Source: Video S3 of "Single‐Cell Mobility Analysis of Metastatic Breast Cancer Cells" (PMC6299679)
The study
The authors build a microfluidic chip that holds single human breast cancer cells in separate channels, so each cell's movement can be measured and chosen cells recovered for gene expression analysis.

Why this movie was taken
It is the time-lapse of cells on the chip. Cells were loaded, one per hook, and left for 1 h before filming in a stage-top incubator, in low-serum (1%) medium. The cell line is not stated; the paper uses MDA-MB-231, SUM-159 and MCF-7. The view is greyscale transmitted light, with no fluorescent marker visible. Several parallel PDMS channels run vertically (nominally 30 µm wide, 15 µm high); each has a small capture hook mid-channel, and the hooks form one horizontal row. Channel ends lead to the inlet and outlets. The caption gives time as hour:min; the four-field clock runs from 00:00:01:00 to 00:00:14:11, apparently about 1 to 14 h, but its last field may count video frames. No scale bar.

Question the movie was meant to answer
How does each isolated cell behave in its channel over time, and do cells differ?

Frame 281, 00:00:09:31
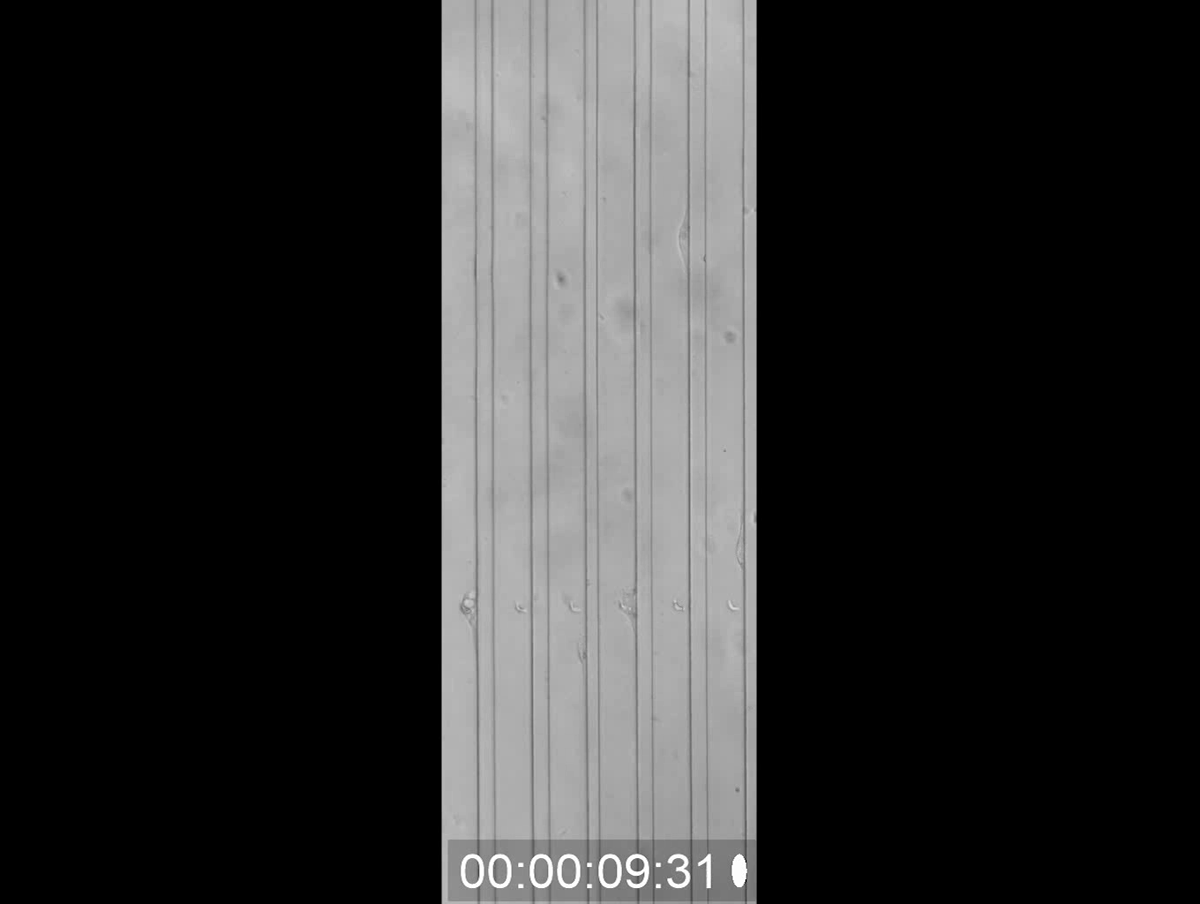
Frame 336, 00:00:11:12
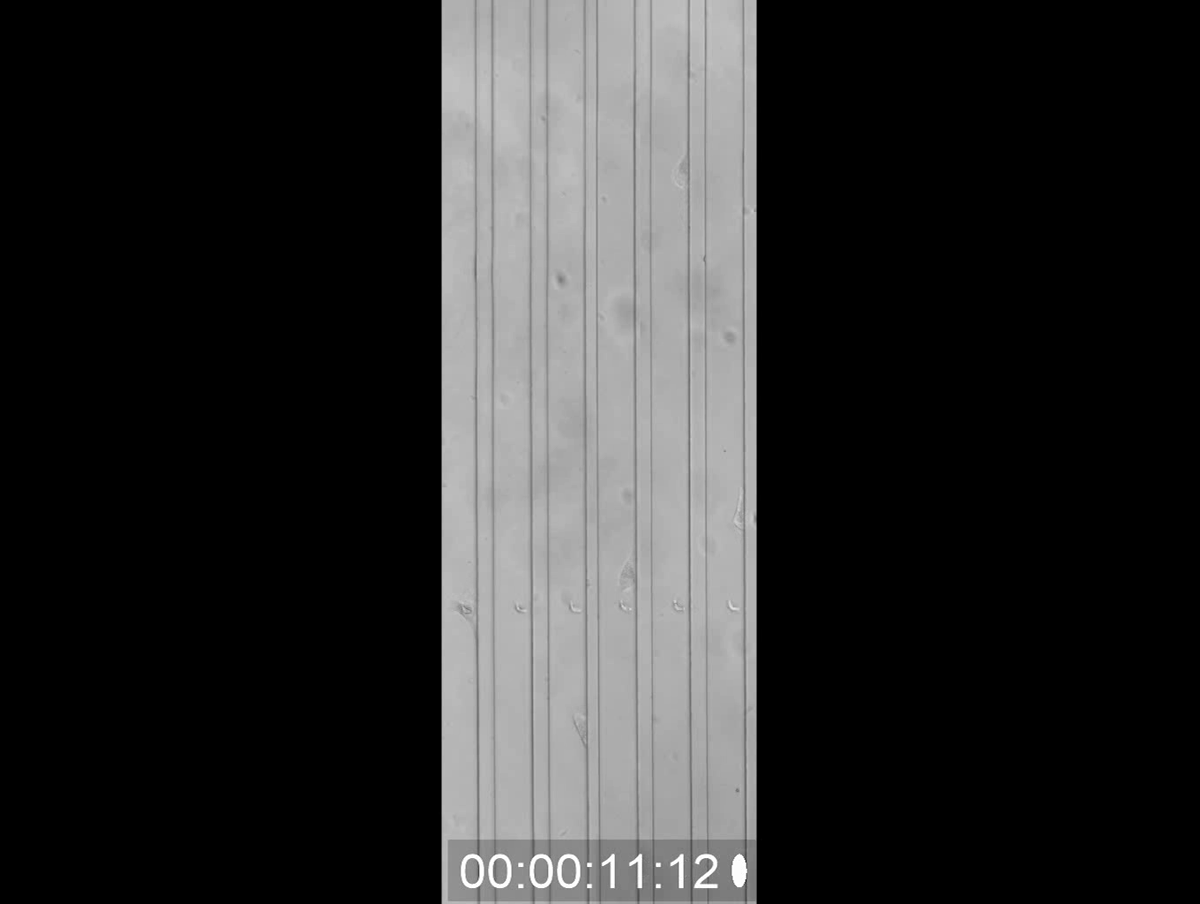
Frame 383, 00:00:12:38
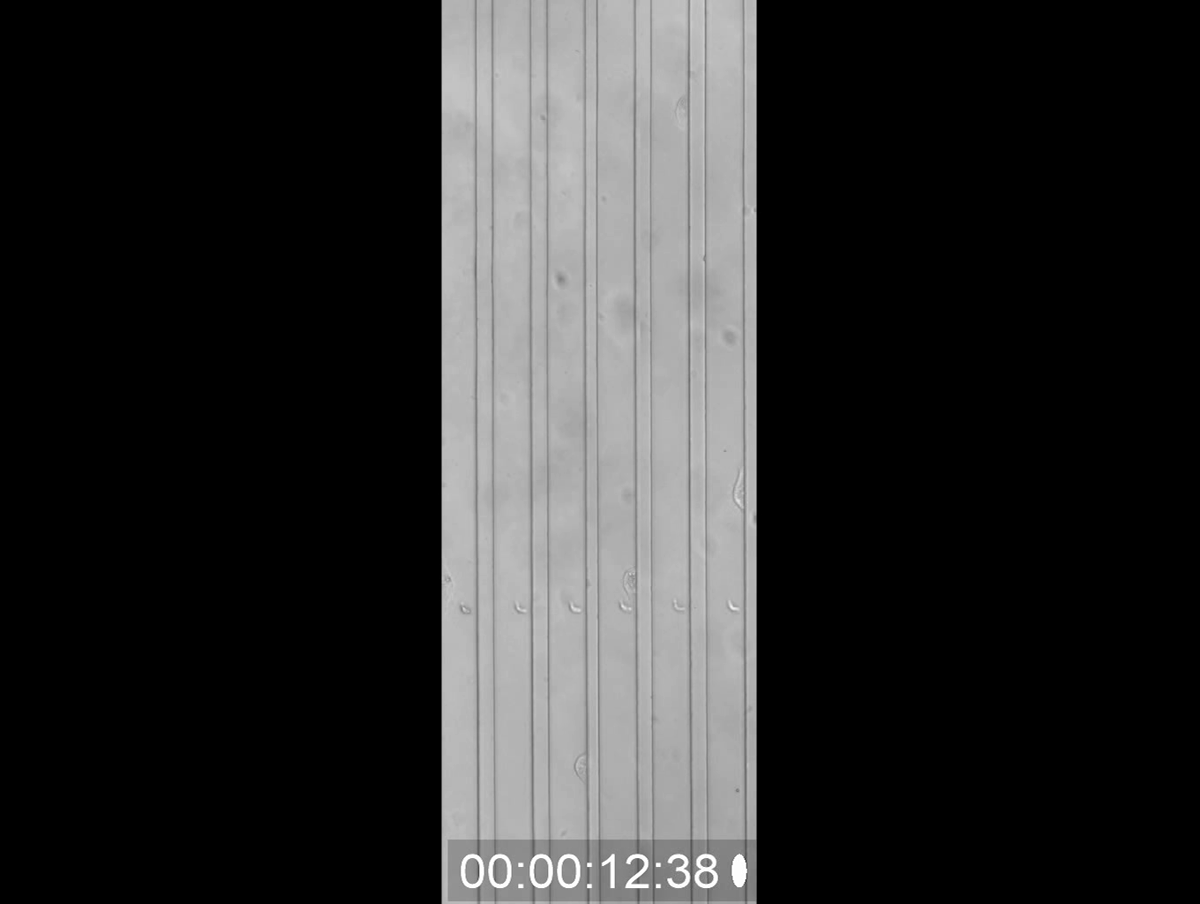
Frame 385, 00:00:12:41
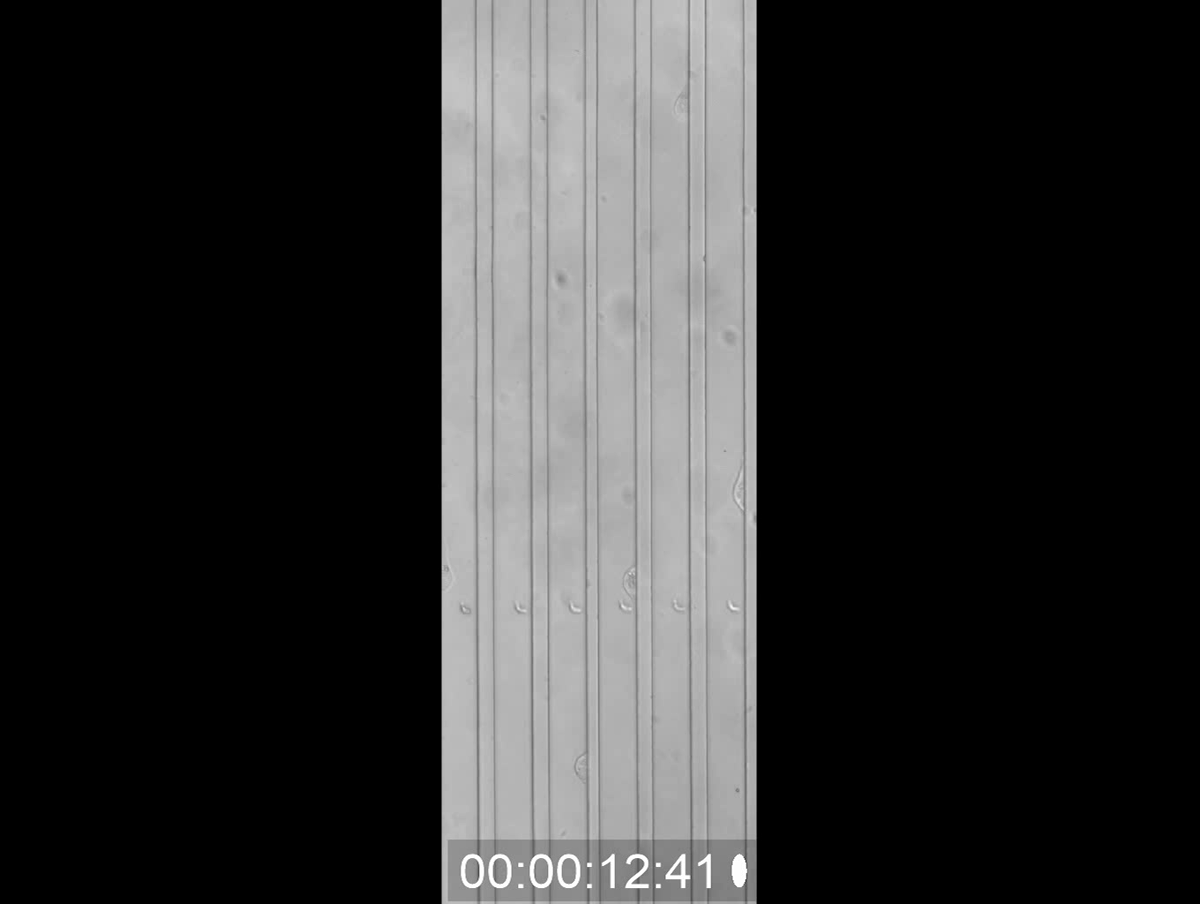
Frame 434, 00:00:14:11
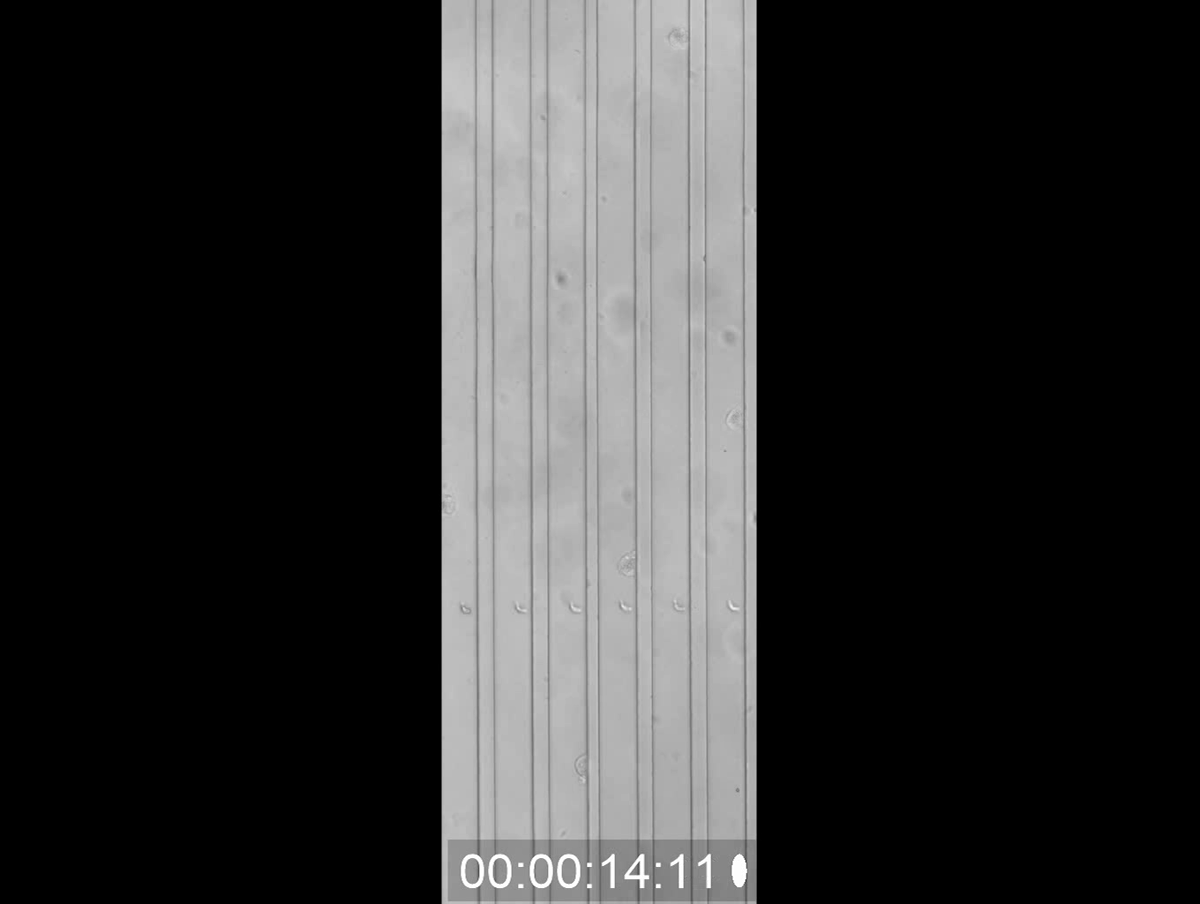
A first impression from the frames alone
Three cells in separate channels climb almost the same distance while the downward cell stops. Between 12:41 and 14:11 the first, fifth and last cells each rise about 50-60 µm (30 µm channels assumed). Their progress is also similar across the intermediate frames, although the fifth falls behind at the end. In the same window the third cell, which had been crawling down, makes no net movement. The hooks stay fixed, so stage drift doesn't explain it. One reading is a common intrinsic speed, with cells differing mainly in when they are free to move. The other is a weak shared upward bias, such as residual flow, a pressure difference or a soluble gradient, which would help upward cells and oppose the downward one. The fourth cell's back-and-forth movement argues against simple passive transport. Earlier staggered steps argued against shared drift then, but not for this late window.

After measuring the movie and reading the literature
Three cells climb equally far, probably by chance
In the last 90 minutes three of five cancer cells in separate channels climb nearly the same distance while one that had been going down sits still, but the match depends on which 90 minutes are chosen and the cells' steps are not detectably linked, so a shared push is not shown and separate crawling is the likelier account.

MDA-MB-231 cells in these channels crawl along one PDMS wall, toward inlet or outlet. The first reader noticed that in the last 90 minutes three of five cells rise by nearly the same amount while the downward one stays put, and offered a common speed or a weak shared upward bias.

The tests that would settle this (beads, balanced reservoirs, reversed inlet) do not exist in the paper's three movies, and the correlation test has few steps. So a bias is not excluded, only unsupported.

The observation is real. Hooks stay fixed to 0.1 px; body centres of cells 1, 5 and the last rise 68, 66 and 71 px (about 54, 52 and 56 µm at a 30-µm channel width), the third moves about 2 px and the fourth 15. A second segmentation agrees for body centres, but leading edges give 67, 62 and 53 px. Bars in Figs S6 and S11 suggest real distances up to 1.6-fold larger.

Evidence for a shared cue comes first. Three of five cells change near the window: the third stops (break at frame 373), the last about doubles its speed (386), and the first leaves its hook. Random trios match this closely only about 3% of the time.

Against it, cell 5 keeps the same pace across frame 385, 53.7 then 52.1 µm, having sped up around frame 316. The third cell had been slowing for hours. None of six channel pairs is significantly step-correlated over frames 289-433, nor any of nine within the window; there the last cell's steps run opposite in sign to the other two climbers', while cells 1 and 5 show r 0.59, p 0.10. Moving the window start earlier raises the spread from 3% to as much as 18%.

A single intrinsic speed also fits poorly: over its long run the last cell is about half as fast as cell 5, whose own 90-minute displacement ranged from about 16 to 72 µm.

The paper's chip-wide endpoints show 20 down- and 15 up-migrating MDA-MB-231 cells with no distance difference, and its text calls movement seemingly random. Fig S12 shows this movie as stills without tracks. Spontaneous starts, stops and double-ended oscillation are established for MDA-MB-231 on 1D lanes.

Verdict: a correct observation, most likely a coincidence among independently crawling cells. What starts and stops each cell is untested, and the claim covers these five cells only.

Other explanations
1. Weak shared upward bias in the late window (flow, pressure, soluble gradient): about 8%. For: the three near-coincident changes above, three of five climbing, the downward cell stopped. Against: cell 5 unchanged across 385, no significant step correlation, cell 3's gradual slowing; loading flow runs downward, so flow bias up would need backflow. Chip-wide MDA-MB-231 counts are 20 down, 15 up, P 0.0886, distances n.s., but these are 18-h endpoints and cannot exclude a brief local bias.
2. One common intrinsic speed, cells differing only in when they are free: about 6%. For: sustained climbs of cells 1 and 5 are alike, 1.68 and 1.67 px/frame. Against: cell 6 sustained 0.91 and cell 3 1.15 downward, and cell 5's own 90-min displacement ranged about 16 to 72 µm.
3. Drift, tracking artefact or passive transport: under 1%; hooks fixed, two segmentations agree on body centres, cells attached and the fourth goes back and forth.

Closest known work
- PMC6299679 (source, opened), nearest for this chip: same movie as Fig S12, up/down symmetry, random direction. Differs: endpoints only. Left as new: only an unexplained late match of three body-centre displacements, not shown to be more than chance.
- PMC11062138 (opened, passages), nearest for the behaviour: review of 1D-lane migration; MDA-MB-231 cells switch spontaneously between moving and spread states, reverse, and can oscillate at both ends. Resembles the starts, stops and back-and-forth here. Differs: fibronectin lanes, not PDMS channels.
- PMC3112217 (opened, passages): MDA-MB-231 and other cells permeate or turn back in tapered PDMS channels. Differs: tapered confinement.
- PMC11806051 (opened, passages): MDA-MB-231 in 3-11 µm channels; applied electric field makes migration more persistent. Differs: imposed cue.
- PMC6136702, PMC6215323: search openings only; imposed EGF or oxygen gradients; leads.

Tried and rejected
- My earlier statement that nothing changes at 12:41 was wrong for cell 6, whose climb about doubles near frame 386; withdrawn.
- Fourth cell against fifth (r 0.69) and last (r 0.87) in 12-frame steps over 300-385, n 7; falls to 0.31-0.32, p 0.23-0.32, with 6-frame steps over 289-433.
- Cells 1 and 5 at r 0.97 with 12-frame steps in the window: n 4, both decelerate; 0.59, p 0.10 at n 8.
- Cell 1's fitted break (422, range 373-422) does not locate its hook release, because tracking starts at frame 361; release is from the strip.
- Automatic flow direction in S1: output truncated; read by eye.
- Tracks before frame 192 not used: brightness steps near 192 and 281.
- Three searches on pressure-guided direction and multistability gave nothing relevant.

